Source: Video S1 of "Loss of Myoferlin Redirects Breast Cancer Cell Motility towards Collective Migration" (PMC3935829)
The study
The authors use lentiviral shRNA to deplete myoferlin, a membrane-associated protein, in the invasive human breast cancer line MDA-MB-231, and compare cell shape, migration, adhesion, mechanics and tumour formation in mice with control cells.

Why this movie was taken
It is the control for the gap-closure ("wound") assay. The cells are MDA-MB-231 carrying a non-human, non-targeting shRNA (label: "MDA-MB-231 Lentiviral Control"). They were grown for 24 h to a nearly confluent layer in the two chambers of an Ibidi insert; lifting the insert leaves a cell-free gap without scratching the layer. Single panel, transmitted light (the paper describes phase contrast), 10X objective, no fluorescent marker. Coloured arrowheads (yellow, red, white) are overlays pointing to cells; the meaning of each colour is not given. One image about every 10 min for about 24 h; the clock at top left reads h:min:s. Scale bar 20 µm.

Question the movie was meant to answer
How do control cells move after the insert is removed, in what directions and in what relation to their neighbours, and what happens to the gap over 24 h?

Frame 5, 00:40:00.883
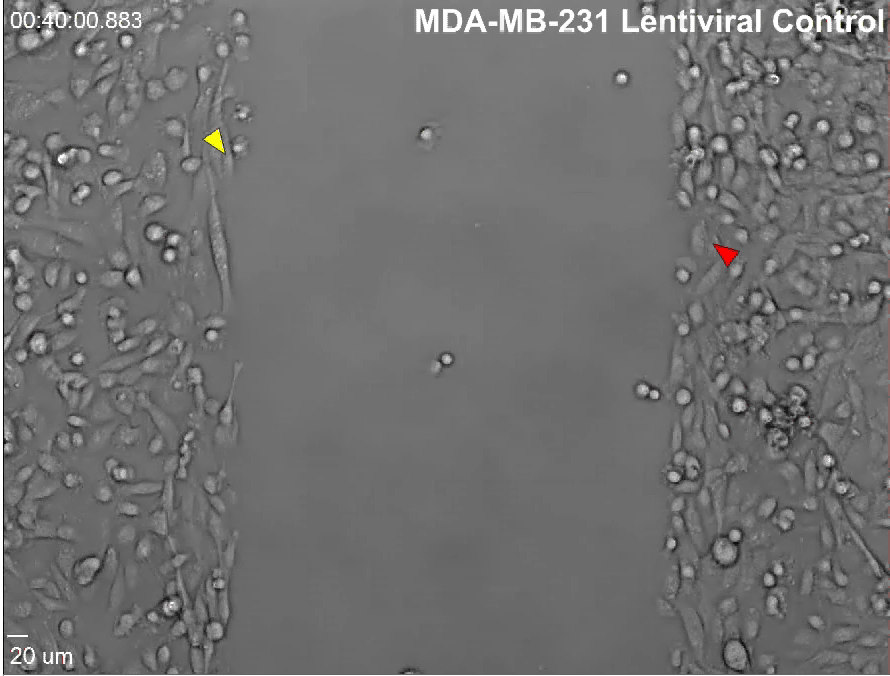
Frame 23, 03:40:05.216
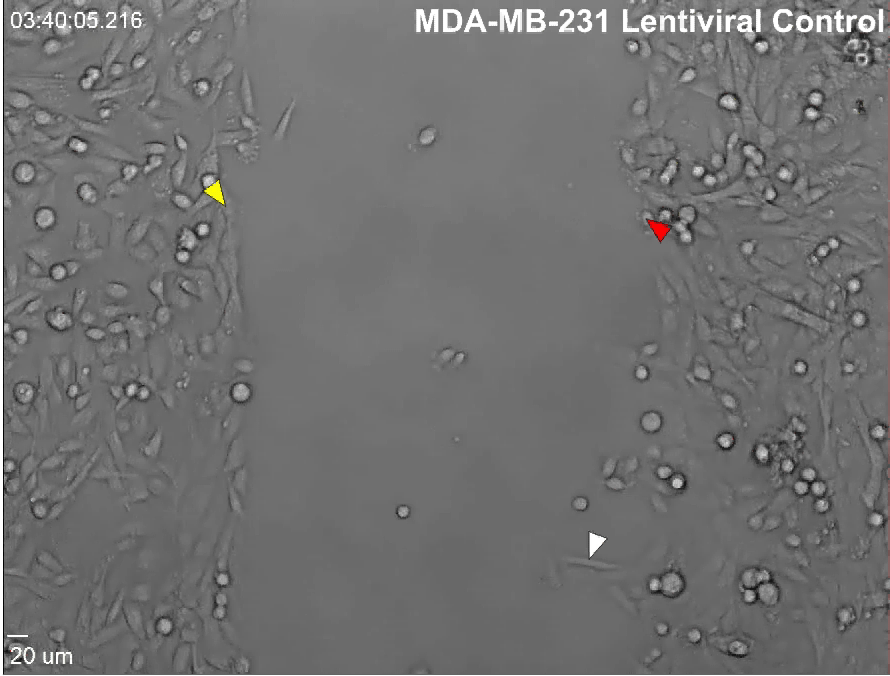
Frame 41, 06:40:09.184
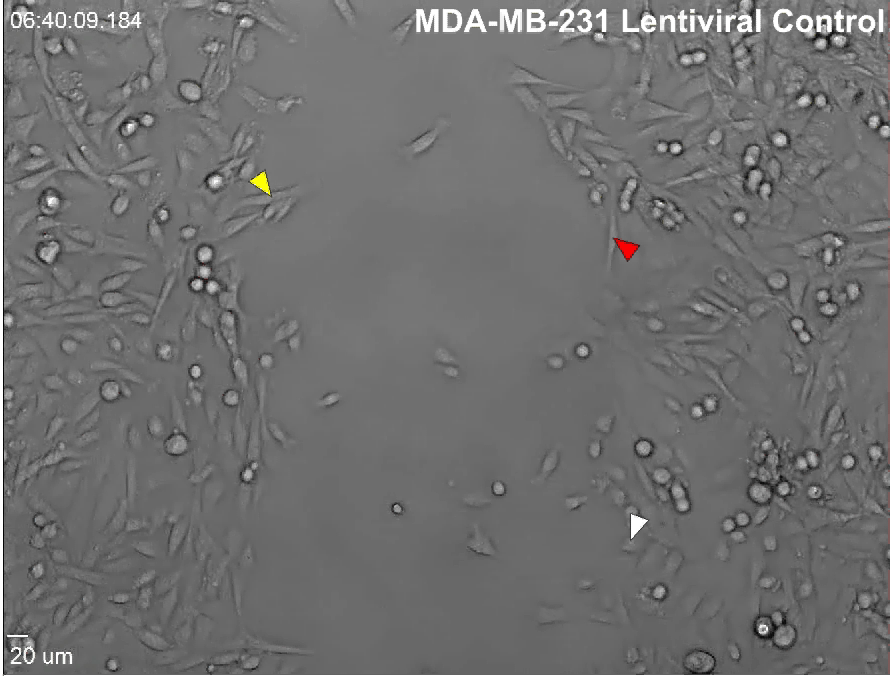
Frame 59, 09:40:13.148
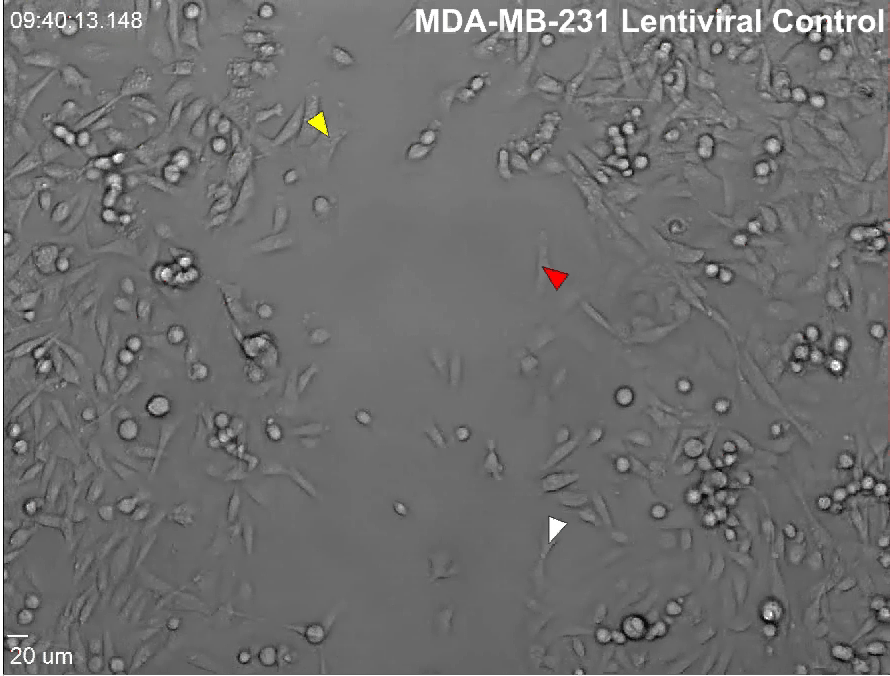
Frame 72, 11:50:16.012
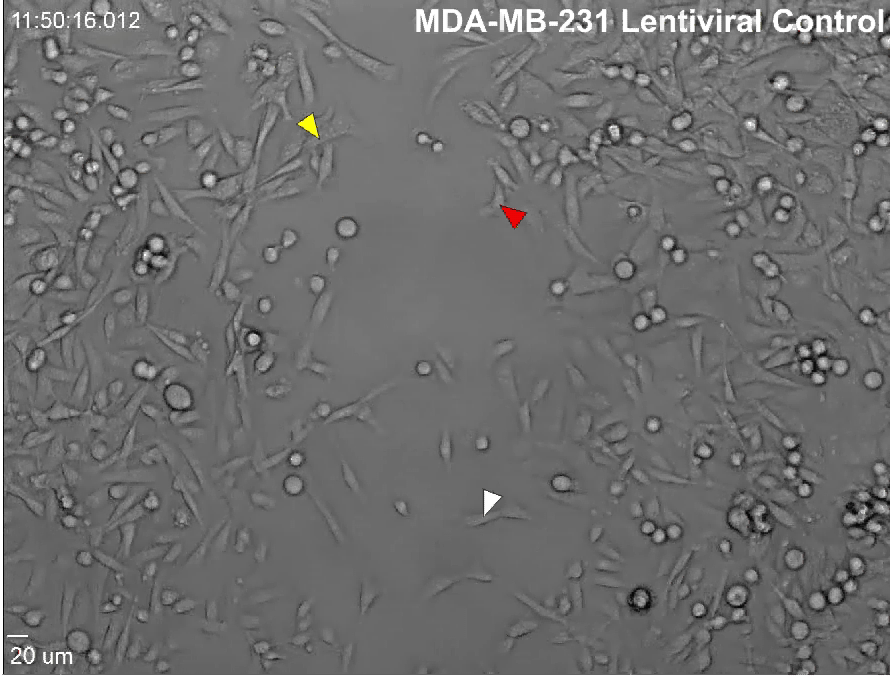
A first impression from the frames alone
Isolated cells surrounded by free substrate hold station for about 9-11 h while cells leaving the borders travel over 100 µm. After the first 40 min the central pair and the upper gap cell stay within roughly 10-15 µm. The pair does so until about 11:30 and the upper cell until about 9 h, before it later rounds and divides. They flatten slowly and take elongated shapes, so they look attached and alive. Over the same hours the marked border cells cover about 100 µm or more. If free space and weak cohesion were enough to drive migration, these cells should be the freest movers. Possible reasons (inference): the gap floor, masked by the insert wall for 24 h, lacks matrix laid down by cells; outward movement may need neighbours (contact repulsion or soluble factors); or these are late-attaching, less fit cells. The first two would mean the assay partly measures conditioning of the substrate or crowding, not only motility.

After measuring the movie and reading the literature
Stranded cells in the gap hardly move
In one film, three of four cells lying loose in an empty gap attached and then stayed within about 17 micrometres for 8-11 hours while three marked border cells moved about 100-200 micrometres; why is untested, but they began unattached, and at least one crawling border cell crossed the same bare floor quickly.

The cause could not be tested: there is one control film, no coated floor and no replicate. What can be tested is whether some cells in the gap stay put, and they do.

Four control cells lie in the gap at frame 1. Three attach and hold station: a touching pair and one cell above. The fourth stays round and drifts to the right border. From frame 5 to 70 the pair stayed within 13 um of its start; from frame 5 to 54 the upper cell stayed within 17 um. Three of three border cells marked by the authors moved 99, 193 and 206 um over frames 5-70. These were chosen by the authors, and my attempt at an unselected measure of border advance failed. Nor do all others move: 3 of 10 other tracks were almost still, and two marked cells paused for hours. Stage drift does not explain the difference.

The upper cell is alive. It extends lamellae and becomes elongated by about 6 h. After a border cell collides with it, a round cell is back at its site and divides at 11:40, though identity through the tangle is not certain. Two flat cells remain at the pair site after border cells arrive.

Their history is the clearest difference. All four gap cells are round at frame 1 and shift right by 14-37 px in the first interval, while the borders shift 2 px or less. They were loose, probably dislodged with the insert (inference), and had to re-attach and polarise. I give this about 55%. Against it, the upper cell made little headway even once elongated, and the pair stayed put for nearly 11 h.

A floor that stops every cell is contradicted by one border-derived cell that moved 85 um in 2.3 h ahead of the front. That cell had others within 10-41 um, while the residents were mostly more than 50 um from anything, so a need for neighbours remains open. Chance, with two independent sites, also remains open.

The paper passages read do not mention gap cells; Figure 2 shows them without comment, Figure 3 does not identify them, and Figures 1 and S1 are not about this assay. The nearest opened work describes statically spreading isolated MDCK cells and cell-laid footprints; density did not change MDA-MB-231 speed on 2D collagen. What is left is a small, real observation and a caution: note how a cell came to be in the gap before counting it as free to move.

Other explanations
1. Unconditioned floor (about 15%). For: footprints aid spreading and motility of MDCK cells, some of which spread statically. Against: 1 clear case here, track 5, moved net 85 um in 2.3 h ahead of the front, hourly steps 27-49 um. So bare floor does not stop every cell; a slowing effect or a self-made patch is not excluded, and no coated control exists.
2. Neighbours needed, by contact or soluble factors (about 15%). For, and not excluded: track 5 had other objects 10-41 um away, whereas residents were mostly more than 50 um away (77 of 106 points). Beyond 50 um the non-resident points are nearly all a small round object, so the decisive comparison is missing. Against, weakly: at 25-50 um others moved a median 12 um/h (24 points, 5 tracks, including that object), residents 3.5 (19 points, 2 tracks); the touching pair did not separate widely; both sites stayed occupied after contact. MDA-MB-231 density dependence was absent on 2D collagen.
3. Slow individuals by chance (about 15%): two independent sites, one movie; 3 of 10 other tracks were also near-still.
Stage drift and replacement before contact are rejected for the stated windows.

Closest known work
Nearest opened: PMC8257581 (passages). Same: isolated attached cells that spread statically or explore little, with cell-laid footprints affecting spreading and motion. Differs: MDCK cells on printed fibronectin, with the footprint tested. Left as new: only the description of three MDA-MB-231 cells in an insert gap, with no mechanism.
PMC5458548 (opened, passages): MDA-MB-231 speed rises with density through IL-6/8 in 3D, not on 2D collagen.
PMC4343191 (opened, passages): MDA-MB-231 has migratory subpopulations with different Smad3 activity; not a gap assay.
Not opened, abstracts only: PMC2927909, PMC4398973 and PMC4058079, on contact inhibition and repulsion in dispersal. "Contact enhancement of locomotion in spreading cell colonies" (Nat Phys 2017) seen only as a reference in a check.

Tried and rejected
Two trackers failed on the sites before the one used. The first drift check was unreliable in x on the left and was replaced (a check crashed). Automatic front advance failed. Knockdown movie as a replicate rejected: objects look like debris. Bare floor stopping every cell rejected by 1 track. Contact releasing the residents not supported. My earlier remark that the longer knockdown excursions came from joined objects was not checked and is withdrawn.

